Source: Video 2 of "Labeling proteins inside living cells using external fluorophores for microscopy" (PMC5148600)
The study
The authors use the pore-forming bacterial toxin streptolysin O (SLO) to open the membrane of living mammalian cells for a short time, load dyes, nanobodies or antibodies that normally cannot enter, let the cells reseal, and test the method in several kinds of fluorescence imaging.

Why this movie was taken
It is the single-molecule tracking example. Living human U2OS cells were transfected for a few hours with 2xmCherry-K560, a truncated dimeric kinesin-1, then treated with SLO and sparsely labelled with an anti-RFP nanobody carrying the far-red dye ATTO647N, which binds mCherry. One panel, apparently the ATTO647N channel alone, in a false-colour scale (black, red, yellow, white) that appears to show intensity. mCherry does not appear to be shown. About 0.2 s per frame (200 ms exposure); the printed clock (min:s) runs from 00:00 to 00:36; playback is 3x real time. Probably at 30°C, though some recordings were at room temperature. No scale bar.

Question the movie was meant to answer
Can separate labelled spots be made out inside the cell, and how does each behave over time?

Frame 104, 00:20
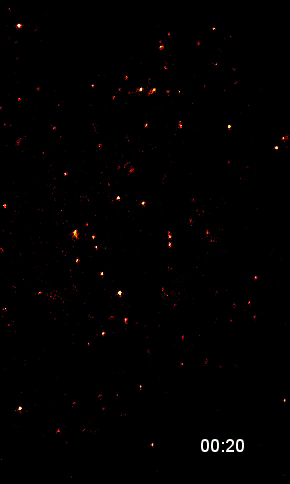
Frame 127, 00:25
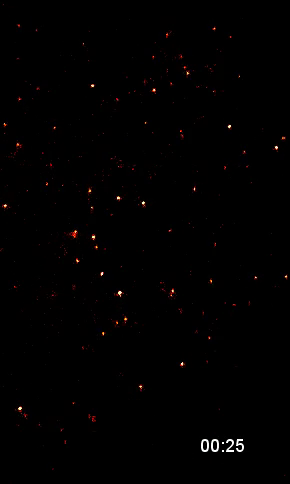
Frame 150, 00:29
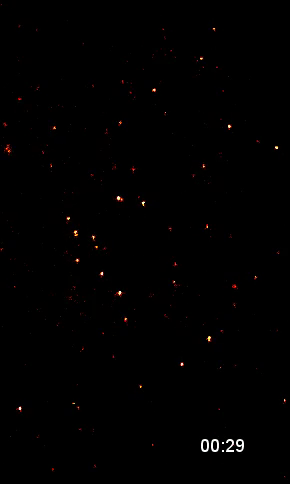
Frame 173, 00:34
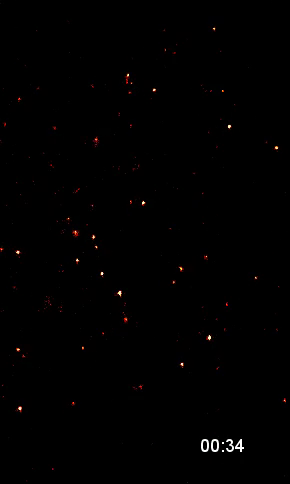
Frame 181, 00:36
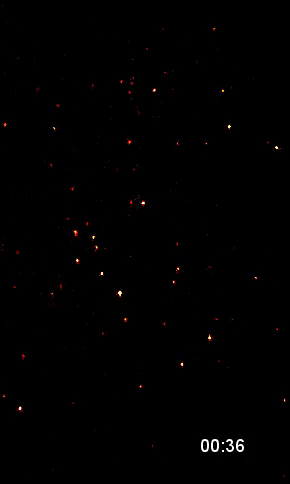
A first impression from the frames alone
A walker passes one fixed molecule at full speed, then slows smoothly and parks short of a second, nearly on the line joining them. Seen: a molecule approaches the left fixed spot at ordinary walking pace, merges with it, and emerges on its far side. It then advances at about half speed, decelerates, and from about 00:32 sits nearly still to the end, about two to three spot widths short of the right fixed spot. Its path lies close to the line joining the fixed molecules, and it stays parked after the left one vanishes. Inference: all three may share one microtubule, with the fixed molecules as stalled motors or obstacles. A gradual slowdown is unlike the abrupt stops elsewhere. It could mean an elastic load such as a snagged tether, a bound partner picked up at the first fixed spot, or a crowded or ending track. Another motor still runs at full speed at the same time, so a cell-wide ATP shortage is unlikely.

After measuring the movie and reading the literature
A kinesin slows past a spot, then parks
In one event, a labelled motor molecule in a living cell halved its speed as it passed close beside a stationary molecule, crept on for about four seconds and then parked; why it slowed cannot be told from this movie.

The cause of this event cannot be tested here: there is no microtubule image, no channel for the unlabelled motors, and only one resolvable encounter.

What is seen is real. A labelled kinesin walks up to a long-lived fixed spot, blends with it for about eight frames, emerges on the far side and parks between the two fixed spots until the movie ends. Its speed is 1.69 px/frame on approach, about 0.8 after the encounter and 0.04 once parked.

Some of the first reading needs correcting. The motor does not pass at full speed: it halves its speed at frame 141, just before the fixed spot. Its path runs 1.3 to 1.6 px to one side of that spot, well beyond localisation bias and, on an inferred scale, several microtubule widths. It stops about 12 px short of the second spot, too far for contact. Simple obstacles on one straight microtubule are therefore poorly supported, and a spring stretched from the merge is rejected.

Other parts held up better than I first thought. A gradual ending fits best, though three constant speeds fit nearly as well. Two other runs that park, A and B, stop abruptly by the same fits, and a third is too irregular to judge, so the gentle stop does differ from the two that can be compared. My earlier claim that other runs park in the same way with nothing nearby is withdrawn; one of them may itself have met another spot. Alignment with both spots is also unlikely by chance, about 0.06% per random path and about 1% over the walkers available, though the event was chosen for it. A shared bundle or a crossing is not excluded.

Further doubts remain. The motor is unresolved during the merge, the left spot brightens before it and dims just after, and the mover is fainter afterwards, so an identity swap is possible. The left spot vanishes within a frame or two of parking, with no recoil.

The likeliest account is still ordinary: a motor among many unlabelled copies changed track, met crowding or became inactive. Five of 15 walkers, this one included, slow by more than 40%, although that count includes final stops. Slowing and sticking at obstacles is known in vitro, crowding is modelled, and track switching has been seen in fixed neurites. The source paper shows no such event and excludes spots that run into others. What is left as new is one live-cell example beside a visible stationary molecule, cause unknown.

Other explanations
(a) Transfer to another microtubule near the left spot (about 25%, inside the best explanation). For: sudden break at frame 141, lateral scatter in 141-143, switching reported for kinesin-1. Against: incoming and outgoing lines nearly coincide; blended, clipped fits; no microtubule image.
(b) The fixed molecules, or a bundle or crossing they mark, are involved in the slowing: about 15%. For: low chance alignment, break beside the spot, path extrapolating to about 1.1 px from the right spot. Against: the 1.3-1.6 px offset argues against one straight microtubule (not against a bundle); it stops 12 px short of the second spot; fitting only the emerging part gives a steeper line that would miss the right spot by about 2.7 px, with large error.
(c) Elastic load or tether: about 5%. Single-exponential slowing from the merge is rejected, BIC -13.5 against -65.9, and there is no recoil after frame 162 (-0.05±0.04 px/frame). Exponential slowing that starts late is the preferred fit, so a late load is not excluded.
(d) Partner picked up at the left spot: about 5%. Fitted mover brightness falls rather than rises: 3750±1132, 2379, 2049, 1770. The fixed spot stays until 161. A dark partner is not excluded.
(e) Identity swap in the merge: about 10%. Straight continuity argues against it. For: the unresolved frames, the speed change there, lower brightness afterwards, and the left spot's dimming at 148-149.
(f) Cell-wide ATP loss: very unlikely; another walker (160-181) runs at about 1.2-1.5 px/frame.
(g) Drift: excluded; right spot stable to about 0.1 px.

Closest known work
Nearest: PMC6783262 (opened by passages): single kinesin-1 on obstacle-coated microtubules in vitro slows, pauses and often stays stuck. Same: slow-and-park behaviour. Differs: in vitro, known obstacles, mapped tracks. Left as new: one unexplained live-cell example in which the speed break lies beside a visible stationary molecule.
PMC6139881 (opened by passages): model of crowding and inactive motors giving slow or halted periods. Differs: theory, tenths of a second.
PMC5347089 (opened by passages): 7 of 61 single kinesins paused, with no preference for defects. Differs: in vitro.
PMC11136979 (opened by passages): kinesin-1 switches microtubules mid-walk over up to 80 nm in gently fixed neurites. Differs: fixed cells, no parking.
PMC2749942 (opened by passages): K560 runs at 0.83 µm/s in live COS cells; only spots clearly separated from neighbouring fluorescence were analysed. Differs: no encounters studied.
Schneider et al. 2015 (roadblock side-shifting) was seen only as a citation in a check, not opened.

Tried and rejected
My first draft said that other runs park in the same gradual way with no fixed spot near. The check in a check went against it and I withdraw it: A and B stop abruptly, C is undecided, and run B's parking place already shows faint signal in frames 57-58 before arrival, then a merged bright spot, so B may itself be an encounter. Nearest long-lived spots to the parking places of A, B and C are 20 px or more away, but short-lived or dark ones were not tested.
Spring from the merge: rejected. Drift and brightness-dependent bias: rejected. Encounter count: 25 walkers, 0 within 2.5 px against 0.2 expected; uninformative, since the tracker breaks at merges and missed the known case. No sustained run used the line in frames 41-136, but faint brief streaks lead toward the left spot near frames 49, 103, 114 and 131-133.

